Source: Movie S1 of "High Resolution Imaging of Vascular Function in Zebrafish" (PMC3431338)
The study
The authors build a high-speed fluorescence imaging platform to measure blood flow, vessel diameter and endothelial barrier function in live, unanaesthetised zebrafish at 3 and 5 days post-fertilization, before and after vasoactive agents.

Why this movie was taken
It illustrates the raw data and cell tracking used to measure flow in the dorsal aorta. The fish are chrna1 mutants (paralysed), carrying kdrl:GFP (endothelium) and gata1:dsRed (red blood cells). The fluorescent objects are the DsRed-labelled red blood cells, displayed in green here. Widefield, 10X objective, CMOS camera, 2 ms exposures, about 486 frames per second at acquisition. The same 1.5 s period is shown twice, slowed 10-fold: first the cells alone, then with white round spots added by Imaris software to mark segmented cells. The printed clock runs from 0 to 1.497 s and so should restart for the second section. Scale bar 30 µm. Age and treatment of this fish are not stated.

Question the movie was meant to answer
How do individual red blood cells move along the aorta over time, and how well can software spots follow them?

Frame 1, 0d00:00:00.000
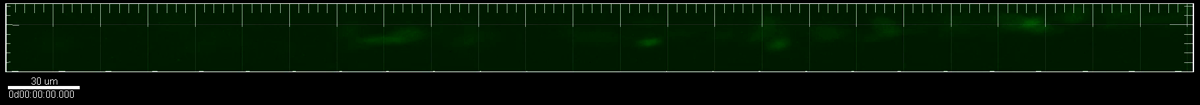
The dorsal aorta carries blood from the heart toward the tail, and its red cells serve here as natural flow tracers. Zebrafish red cells are nucleated, flattened ovals, and the gata1 promoter drives DsRed in them; plasma is unlabelled and the kdrl:GFP endothelium is not displayed, so the vessel wall has to be inferred from where the cells travel. The chrna1 mutation removes a subunit of the muscle acetylcholine receptor, so the trunk cannot twitch. The heartbeat starts within the heart muscle itself and continues, which allows flow to be measured without anaesthetics that can depress the heart. In larval zebrafish, each ventricular beat sends a pressure pulse down the aorta, so the cells should speed up in systole and slow in diastole; 1.5 s should cover a few beats.

At time zero, roughly half a dozen distinguishable red cells or small groups are scattered along nearly 500 µm of vessel, with dark plasma between them. Some are compact and bright, others faint and diffuse, probably because they lie at different depths in the lumen. The longest patch, about 30 µm, is too long for one red cell and probably contains overlapping cells. One frame cannot reveal direction, speed or cardiac phase.

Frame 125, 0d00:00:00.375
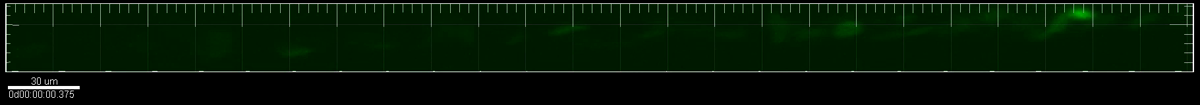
The heart is driving the red cells one way along the aorta, presumably tailward, in pulses, while a few cells leave the stream sideways. Blood still moves at about 1.9 mm/s at time zero, runs down to about 0.5 mm/s by 0.20 s, then quickens to about 2.2 mm/s near 0.30 s and eases to about 1.6 mm/s by 0.375 s. A bright pair and a fainter cell behind it share this speeding up and slowing, as expected if one ventricular pressure pulse moves the whole blood column. Fast phases at least 0.3 s apart suggest about three beats per second, though this needs more beats. By 0.12 s the long patch from time zero has become two cells, supporting the overlap reading. I see no reversal along the vessel.

In the downstream part, a large cell slows, drifts to one margin, rounds up and is gone by 0.26 s, probably into a side branch; in zebrafish, intersegmental arteries open from the aorta (PMC5747476). A small dim body leaves across the opposite margin at 0.11–0.13 s. Upstream, several cells instead cross the stream obliquely from margin to margin, so another vessel, perhaps an intersegmental vein, probably lies over or under the aorta.

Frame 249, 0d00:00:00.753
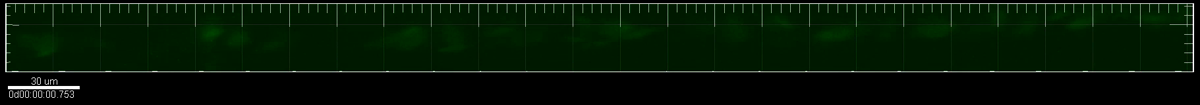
The aorta passes through a trough in flow, takes another full pulse from the heart, and gives up red cells to side vessels. Cells slow from about 1.3 mm/s near 0.4 s to about 0.55 mm/s by 0.50–0.55 s, quicken from about 0.57 s to a peak near 2.2 mm/s around 0.67 s, and are back to about 1.3 mm/s by 0.753 s. Cells all along the vessel change pace together, and the stream does not stop or reverse. In zebrafish the elastic bulbus arteriosus stretches in systole and recoils in diastole, which probably sustains this diastolic flow. The peak comes about 0.37 s after the last, a little under three beats per second.

A cell gliding along one margin in the upstream third stops at 0.41 s, bends like a hook and slips outward by 0.46 s, so a branch mouth probably opens there. Downstream, a large cell leaves at 0.42–0.45 s where one left in the first beat, and another turns out across the opposite margin at about 0.2 mm/s between 0.54 and 0.62 s.

The bright cells have left and fainter, more numerous ones follow, probably because of depth or DsRed content rather than bleaching. Such dim, overlapping cells should be harder for software to separate.

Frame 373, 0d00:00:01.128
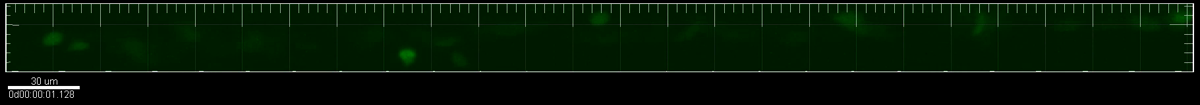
The heart delivers a third pulse, while one red cell stops at the edge of the aortic stream. Cells slow to about 0.65 mm/s by 0.87 s, quicken from about 0.90 s, reach about 2 mm/s between 0.94 and 1.03 s, and fall to about 0.85 mm/s by 1.128 s. The fast phases are roughly 0.34 s apart, supporting just under three beats per second.

A bright cell along one margin, travelling at about 1.5 mm/s, halts at 1.0 s at the same place where a cell slipped outward in an earlier beat, and stays for about 0.13 s while others pass. It rounds up with a short taper pointing outward, so it is probably lodged in that branch mouth rather than adhering to endothelium.

Side exchange is not confined to this cell. Mid-vessel, a faint cell stalls near the opposite margin from about 0.77 s, moves outward and fades by 0.82 s; another stalls downstream over the same time, and a bright cell leaves there at 1.09–1.11 s. These places lie a few segment lengths apart, as intersegmental arteries might.

A cell near the margin opposite the held cell covers only half the distance of midstream cells, as expected from wall drag.

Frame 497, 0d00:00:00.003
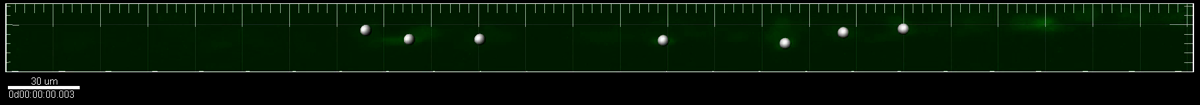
The heart delivers a fourth pulse, while the red cell held at the aortic edge leaves the stream sideways. Midstream cells drift at about 0.55 mm/s until 1.21 s, quicken to about 2 mm/s by 1.27 s, peak near 2.2 mm/s at 1.31 s, stay above 1.8 until about 1.37 s, and run down to about 0.75 mm/s by 1.497 s. This pulse follows the last by a little over 0.3 s, supporting about three beats per second.

The held cell stays at the same point along the vessel for about 0.25 s, then lengthens outward into two lobes. Its outer lobe crosses the edge of the field by 1.29 s, the inner lobe follows, and all is gone by 1.34 s. It leaves along the path taken by the earlier cell at this spot, so it was very probably squeezing into a side vessel; simple detachment or loss of focus fits poorly. Downstream, a dim cell also turns out of the aorta and travels outward between 1.42 and 1.47 s.

The clock has restarted, so this is the first beat replayed. Software marks seven cells, some barely visible, but leaves a bright elongated downstream patch unmarked, showing that detection is incomplete.

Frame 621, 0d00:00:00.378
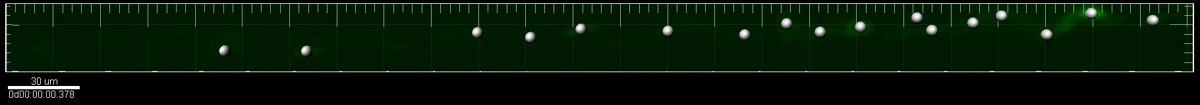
The replayed first pulse moves the aortic red cells as one column. Groups of marked cells advance at about 1.0–1.2 mm/s between 0.19 and 0.255 s, about 2 mm/s to 0.318 s, then 1.4–1.8 mm/s to 0.378 s. Upstream and mid-vessel cells share this speeding up and slowing, which supports a common pressure pulse, while a few marginal cells downstream lag.

Software follows this bulk motion better than it counts cells. Marked spots rise from 10 to 17 over the last 60 ms, yet at that speed only about two could have newly entered, so several were probably already present but unmarked. Of the two cells from the original long patch, only one is marked at 0.123 s, and neither seems to be at 0.189 s. The large cell that leaves downstream is unmarked as it slips out at the margin near 0.25 s.

One spot lying outside the stream at 0.117–0.123 s is not a false detection: a small dim body is moving outward there, away from the aorta, probably in a side vessel. Spot number therefore cannot stand for haematocrit, both because cells are missed and because some marked objects are not in the main stream.

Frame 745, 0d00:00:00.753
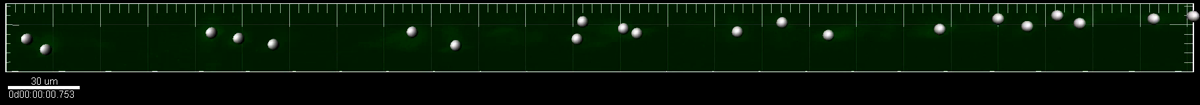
The aorta passes through the same diastolic trough, then the heart's second pulse re-accelerates the blood, and the software marks now resolve this well. Matched red cells ease to about 0.55–0.7 mm/s by 0.50–0.56 s, quicken past 1 mm/s over the next 60 ms, reach about 2.1–2.2 mm/s at 0.66–0.69 s, and slow to about 1.3 mm/s by 0.753 s. The second pulse is therefore as strong as the first. One marked pair moves nearly 100 µm in the last 60 ms while staying about 6 µm apart, so those cells are probably in neighbouring streamlines.

Marks also follow cells leaving the aorta: one goes outward with the hooked cell at its branch mouth from 0.41 to 0.46 s, and another goes out at the opposite margin downstream at 0.43–0.45 s. Such tracks slow and turn because the cells do.

Marking remains patchy. A visible cell entering upstream at 0.438 s has no spot, yet is probably the one marked 60 ms later. Spots fall to 12–13 during acceleration, then jump to 21, though entry minus exit should add only about two. Probably dim, overlapping cells cross the detection threshold intermittently. Speed is therefore safest from several cells matched over short intervals, not from long individual tracks.

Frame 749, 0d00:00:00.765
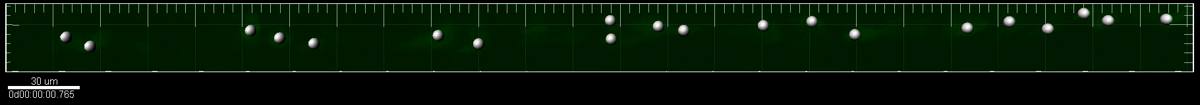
The aortic column keeps moving one way and is already well into the run-off after the second pulse. The 20 red cells whose marks I can follow advance at a median of about 1.0 mm/s over these 12 ms, down from about 1.3 mm/s in the preceding 30 ms.

The slowing is uneven: five upstream cells still make 1.4–1.5 mm/s, while most in the downstream third manage 0.4–1.0. Many of the slower cells run near one margin, so wall drag probably contributes. In a side-by-side pair mid-vessel, the more central cell likewise draws level with its marginal neighbour. Loss of blood to side branches, vessel shape, depth or a travelling pressure wave could also contribute, and 12 ms cannot separate these.

Detection is steadier here: marks go from 21 to 20 as one leaves downstream. Yet one mark jumps 12 µm in 6 ms and the most downstream one nearly stops, probably re-centring on dim cells. My advice to use short intervals therefore needs a limit, because placement errors weigh heavily over so few milliseconds.

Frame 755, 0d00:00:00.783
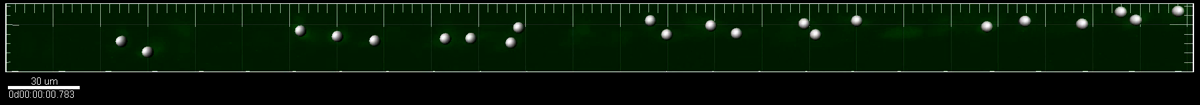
The aorta holds a steady post-pulse flow rather than slowing further: matched red cells advance at a median of about 0.95 mm/s, with no consistent change over these 18 ms. The difference along the vessel also persists, with the five most upstream cells at about 1.2–1.4 mm/s and the six farthest downstream at only 0.3–0.9, so placement noise alone is unlikely to explain it. Wall drag remains plausible: in the mid-vessel pair, the more central cell pulls about 7 µm ahead, at 1.3 against 0.9 mm/s. Widening, depth or a pressure wave is not excluded.

One cell has really stopped. A compact mid-vessel cell stays within about 1 µm of one point from 0.771 to 0.783 s with its mark on it, while thin faint signal slips past and takes a new mark about 10 µm ahead. Downstream, near where large cells left the aorta in the first two beats, another cell slows to about 0.3 mm/s. Both may be at branch mouths, though adhesion is not excluded.

Marks rise from 20 to 22 without any marked cell entering. Three appear mid-vessel, while one disappears although a faint elongated cell remains visible just ahead.

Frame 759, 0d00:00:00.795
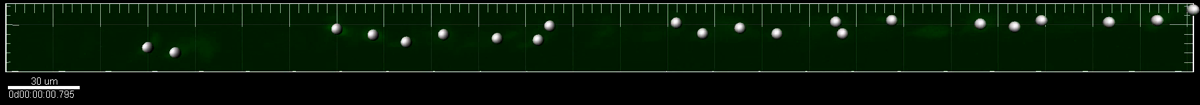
The aorta keeps its post-pulse flow: red cells I can follow advance at a median of about 1.0 mm/s, with no consistent change across these 12 ms. A faint, unmarked cell in the downstream half travels about as fast, so the dim signal includes real blood cells that detection misses.

The difference along the vessel is weaker. The five most upstream cells make about 0.9–1.25 mm/s, several mid-vessel cells reach 1.2–1.4, and those farther downstream mostly 0.55–0.95. The mid-vessel pair I called evidence for wall drag keeps separating, from about 7 to 11 µm. In a pair farther downstream, however, the outer cell gains about 2 µm on its neighbour, close to placement noise, so single pairs are weak evidence for a flow profile.

Marks go 22, 20, 22. The stopped mid-vessel cell keeps its place along the vessel but moves nearly 2 µm toward one margin, as if drawn into a side branch. The slow downstream cell also halts and becomes compact; its mark slips about 3 µm upstream as the cell shortens, so this is not reversed flow.

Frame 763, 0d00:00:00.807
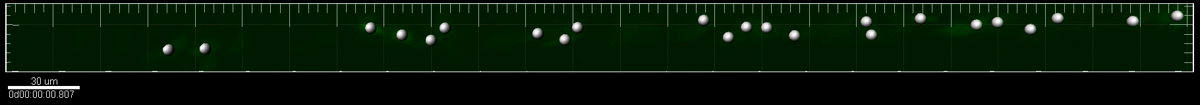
The aorta is still in its steady run-off after the second pulse: followable red cells advance at a median of about 0.95 mm/s, equally in both halves of these 12 ms. Flow is still slower downstream: four consistently marked cells there make about 0.55–0.85 mm/s, against mostly 0.9–1.2 upstream and mid-vessel. One upstream marginal cell makes only about 0.7, so position along the vessel is not the whole explanation.

The stopped mid-vessel cell goes on leaving sideways: it remains at the same point along the vessel and shifts nearly 3 µm farther toward the margin while the mark behind closes from about 16 to 6 µm. The compact downstream cell also stays put as the faint unmarked cell comes alongside it at roughly 1 mm/s. Outward drift favours a branch mouth over adhesion for the first; the second is undecided.

Detection gaps are clear. In one side-by-side pair, a cell loses its mark for a single 6 ms step, then is marked again beside its partner about 13 µm on, so it was probably in transit all along. Marks go 22, 21, 23.

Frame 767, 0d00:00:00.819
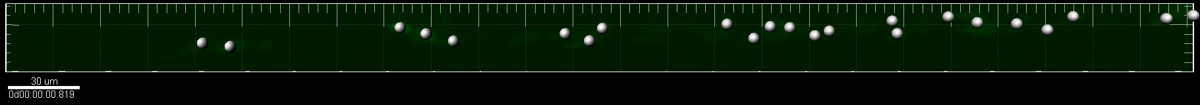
The aorta remains in run-off after the second pulse, perhaps beginning to ease toward the next trough: followable red cells advance at a median of about 0.85 mm/s, slightly below the previous 0.95 and equal in both halves of these 12 ms. The difference is close to placement noise. Most upstream and mid-vessel cells make 0.8–1.2 mm/s, while three neighbouring downstream cells manage only about 0.55–0.7.

Just upstream of those three, a side-by-side pair moves together at about 0.9 mm/s, keeping its spacing, so wall drag produces no measurable shear between these two cells. Local vessel width or depth may matter as much.

The stopped mid-vessel cell completes its sideways move: its mark is another 3 µm closer to the margin at 0.813 s, then the cell fades and its mark goes as neighbours pass along the stream. This outward path probably means entry into a side branch rather than adhesion. The compact downstream cell stays in place and brightens at 0.813 s while the faint elongated cell slides beneath it, then fades by 0.819 s, so it too may be turning out of the stream. Marks go 23, 24, 23.

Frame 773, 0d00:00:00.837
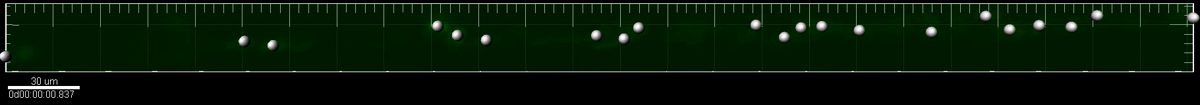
The aorta is easing toward its next diastolic trough: followable red cells advance at a median of about 0.75 mm/s over these 18 ms, below the previous 0.85. This second consecutive fall makes the decline I called marginal more convincing, although placement noise hides its course within the interval. Slowing with no stop or reversal fits continued run-off, probably sustained by recoil upstream. The lengthwise difference persists: the two leading upstream cells make about 1.0 mm/s, most mid-vessel cells 0.7–0.85, and the three neighbouring downstream cells only about 0.5–0.55.

Marks go 23, 22, 21, 21. One exits downstream. In the side-by-side pair, one cell loses its mark, yet faint signal seems to keep pace beside its unshifted partner, so detection probably failed. Two neighbouring mid-vessel marks become one between their expected positions, probably merging two cells. A dim cell enters upstream, while the new border mark sits about 8 µm behind it, so mark and cell may not correspond.

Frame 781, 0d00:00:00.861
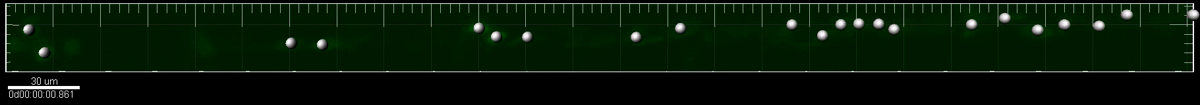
The aorta keeps easing into its second diastolic trough. Followable red cells advance at a median of about 0.65 mm/s over these 24 ms, below the previous 0.75 and close to the 0.55–0.7 of the last trough. The two halves of the interval barely differ and no real reversal appears, consistent with continued elastic run-off.

Most mid-vessel cells make 0.6–0.7, and several downstream only 0.4–0.5. Blood diverted into side branches could explain this, since cells have been leaving near there, as could a wider lumen or marginal position.

Marks go 21, 21, 22. Two mid-vessel marks briefly merge, then one reappears where its upper cell should be, so the 12 µm jump is reassignment, not acceleration. The dim upstream cell travels unmarked about 10 µm ahead of its neighbouring mark, supporting my doubt that they correspond.

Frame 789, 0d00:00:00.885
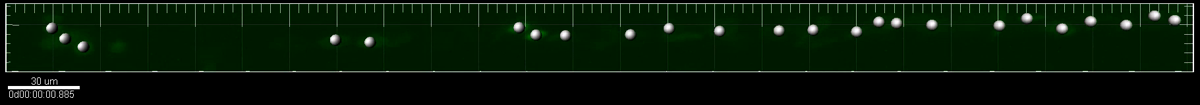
The aorta now sits in its second diastolic trough: followable red cells advance at a median of about 0.6–0.65 mm/s, almost equal in both 12 ms halves, so the column has stopped slowing appreciably. This plateau comes roughly 0.35 s after the last trough, again fitting just under three beats per second. Elastic recoil probably sustains the flow; the next systolic acceleration has not begun.

The lengthwise difference survives the trough. Most upstream and mid-vessel cells make 0.6–0.8 mm/s, while six consistently marked downstream cells make only 0.4–0.5. A mid-vessel pair keeps its spacing at about 0.7, with cell signal flanking both marks, so tracking is trustworthy there.

Marks go 22, 22, 24. One new upstream mark probably picks up a faint cell that has just entered, while the dim cell ahead travels unmarked at about 0.8 mm/s. A very faint upstream cell barely advances because it is moving across the stream, from mid-lumen toward one margin, at about 0.5 mm/s. It follows the oblique path taken by cells in the first beat, so it probably runs in a separate vessel overlapping the aorta, perhaps an intersegmental vein.

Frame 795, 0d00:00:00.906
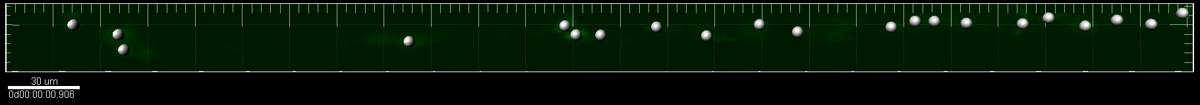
The heart's third pulse is just starting to lift the aorta out of its diastolic trough. Followable red cells advance at a median of about 0.5 mm/s in the first 6 ms, 0.65 in the next, then 0.75–0.8 over the last 9 ms. Single steps are noisy, but upstream, mid-vessel and downstream cells all quicken, as expected from early systolic ejection pushing one connected column. This timing suits the roughly 2 mm/s peak seen later on the first pass.

The lengthwise difference persists: most upstream cells reach about 0.9–1.1 mm/s, while many downstream cells reach only 0.4–0.6. The rise starts too nearly together to show a travelling pressure wave.

Marks go 24, 23, 21, 21. Behind the isolated upstream mark, a cell loses its own mark yet its faint signal keeps advancing, so detection failed. Two mid-vessel marks slip upstream for one step while neighbours advance; probably the software re-centred, rather than blood reversing.

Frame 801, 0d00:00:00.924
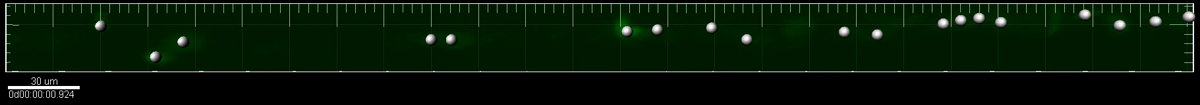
The heart's third pulse keeps accelerating the aortic blood, though it is not yet near the roughly 2 mm/s peak seen later on the first pass. Followable red cells advance at a median of about 1.0 mm/s over these 18 ms, above the previous 0.75–0.8. Most mid-vessel cells make 1.0–1.3 mm/s and those farthest downstream 0.8–0.9, so both regions have quickened while the lengthwise difference remains.

Three upstream cells now give better evidence for wall drag: the central one makes about 1.5 mm/s, passing its neighbour to lead by 11 µm, while those toward opposite margins manage only 0.6–0.75. Unequal depth or mark placement could still contribute.

Marks go 21, 22, 21, 19. One is lost at the downstream exit, but two touching mid-vessel marks merge while the upper cell's signal keeps pace unmarked. Farther downstream, a thin cell loses, regains and loses its mark while moving steadily at about 0.7 mm/s. Detection, not blood flow, is intermittent.

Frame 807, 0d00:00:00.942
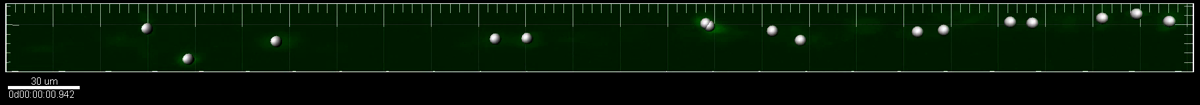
The heart's third pulse is now driving the aorta close to peak flow. Red cells I can follow advance at a median of about 1.45 mm/s over these 18 ms, up from 1.0, rising from roughly 1.4 to 1.6 mm/s. The central upstream cell has already reached about 2.1 mm/s and mid-vessel cells mostly 1.4–1.9, while those farthest downstream make about 1.1–1.2.

The same three upstream cells strengthen the case for wall drag: the central one's lead over its slower neighbour grows from about 11 to 36 µm, while the two marginal cells make only 0.75 and 1.1 mm/s. All three keep their marks, so reassignment is unlikely, though their depths remain unknown.

Detection lags as flow quickens, with marks falling 19, 19, 17, 16, more than downstream exits seem to explain. The bright mid-vessel signal gains a second mark while its leading neighbour loses one. Just ahead, an upper cell disappears from the marking for two steps, then returns about 25 µm on, probably carried along throughout.

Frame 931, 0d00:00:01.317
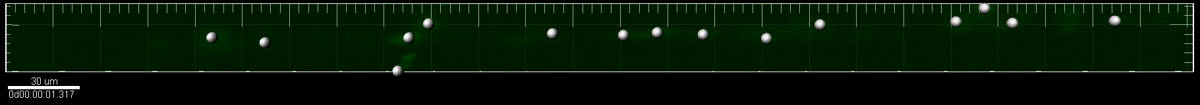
The aorta passes through the third pulse's peak and a full trough, and the heart's fourth pulse rises close to its peak. Matched midstream red cells average about 2 mm/s to 1.008 s and about 1.8 to 1.068 s, slow to roughly 0.9 by 1.128 s and 0.55 by 1.20 s, quicken from about 1.21 s, then average about 2 mm/s from 1.251 to 1.317 s.

The red cell caught at the edge probably arrived as the marginal upstream cell, averaging about 1.4 mm/s. Its mark stays within about 1.5 µm along the vessel from 1.008 to 1.251 s while others pass, then shifts about 8 µm outward and 3 µm back, to the outer end of an elongated signal. This path repeats that of the cell that left here two beats earlier, so squeezing into a branch mouth is very likely. Downstream, marks also follow a cell out across the opposite margin at 1.09–1.11 s.

Marks fall from 16 to 9 by 1.044 s and stay near 9 until about 1.09 s although flow has slowed to about 1 mm/s, then recover to 14. Motion blur of about 4 µm per exposure at peak speed cannot be the whole cause; dim cells were missed. Marked cells just past the held cell at 1.128 s must have crossed the upstream stretch unmarked.

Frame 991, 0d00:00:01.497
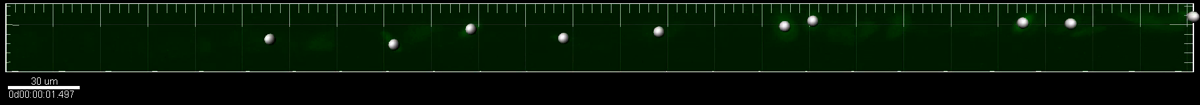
The heart's fourth pulse peaks and ebbs, completing a rhythm of nearly three beats per second. Well-matched midstream red cells average roughly 2.0–2.5 mm/s to 1.347 s, fall to about 1.3–1.6 by 1.407 s, and end at 0.75–1.0 upstream but only about 0.5 downstream. The flow stays forward throughout, consistent with elastic recoil sustaining the run-off.

A probable marginal cell makes only 1.5 mm/s near the peak while its more central neighbour makes 2.4, and drifts at about 0.3 mm/s by the end, supporting wall drag.

The cell held at the edge has passed outward and vanished with its mark by 1.347 s, very probably into a side branch, although the wall is not displayed. Downstream, a dim cell turns out of the stream at about 1.42 s and moves outward until it leaves the field near 1.47 s; a mark follows it from 1.449 s, then lingers briefly at the field edge. This is real side-branch traffic, not a false detection.

Marks fall from 16 at 1.407 s to 10 as flow slows, so motion blur cannot be the only cause of missed cells. Faint cells remain unmarked, some marked cells exit, and few marked cells replace them. Software captures the pulse well, but not every cell.

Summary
The heart drives the aortic blood as one connected column, and its DsRed-labelled red cells report that motion. Flow stays one-way, presumably tailward, and is strongly pulsatile. Four pulses of similar strength peak at about 2.0–2.3 mm/s near 0.30, 0.67, 1.0 and 1.31 s, about 0.34 s apart or just under three beats per second. Each rises in about 0.1 s and decays more slowly to about 0.5–0.6 mm/s, near 0.20, 0.50–0.55, 0.86–0.90 and 1.14–1.21 s, without the column stopping or reversing. Elastic recoil of the bulbus arteriosus, known from other work to smooth flow in fish (PMC12733013), probably sustains this run-off. Cells near the margins often travel more slowly than central ones, as wall drag predicts. The aorta also gives up red cells sideways: several slow at particular places along either margin and leave, and one is held from about 1.0 s and gone by 1.34 s. The second pass replays the same beats with software marks.

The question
The movie answers partly. It clearly shows how red cells move: forward, in shared pulses, at speeds that also depend on lumen position, with some cells diverted into side vessels. Software captures the bulk rhythm well but follows individual cells unevenly. Marks rise from 10 to 17 by 0.378 s, faster than cells could enter. Some merge or jump between cells around 0.84–0.86 s. They number only 9 at 1.044–1.09 s, just after peak flow, and 10 at 1.497 s in slow flow. Not every odd mark is an error: the stalled marks at 0.77–0.82 s and those outside the stream at 0.12 and 1.45 s sit on real cells or bodies. Pooled short-interval speeds are therefore credible; cell counts and long tracks are not. Accuracy cannot be measured without a manual reference.

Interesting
First, the cell held for about 0.25 s stretches into two lobes and leaves outward, at the same mouth a cell entered at 0.41–0.46 s. It very probably squeezed into a side branch. In 4-day zebrafish, intersegmental arteries are about as wide as a red cell, and one cell in them hinders the next (PMC5747476); here no other cell is seen entering while the mouth is occupied. I am fairly confident of a branch, not of which one. Imaging kdrl:GFP simultaneously in several planes would test this.

Second, cells move about 30% more slowly in the most downstream fifth of the vessel than farther upstream. The step lies close to a place where cells leave at both margins, so branches may divert blood; a wider lumen or sampling nearer the wall is possible. I am fairly sure of the difference, not its cause. Volumetric tracking with lumen diameter and branch flow would separate these.

Third, in the upstream part a dozen or so cells cross the stream obliquely from margin to margin in 1.5 s, and at least one does so mid-vessel near 1.1 s. They probably run in other vessels over or under the aorta, perhaps intersegmental veins. Widefield imaging cannot separate the depths, so such cells could contaminate aortic tracks. Optical sectioning would tell.

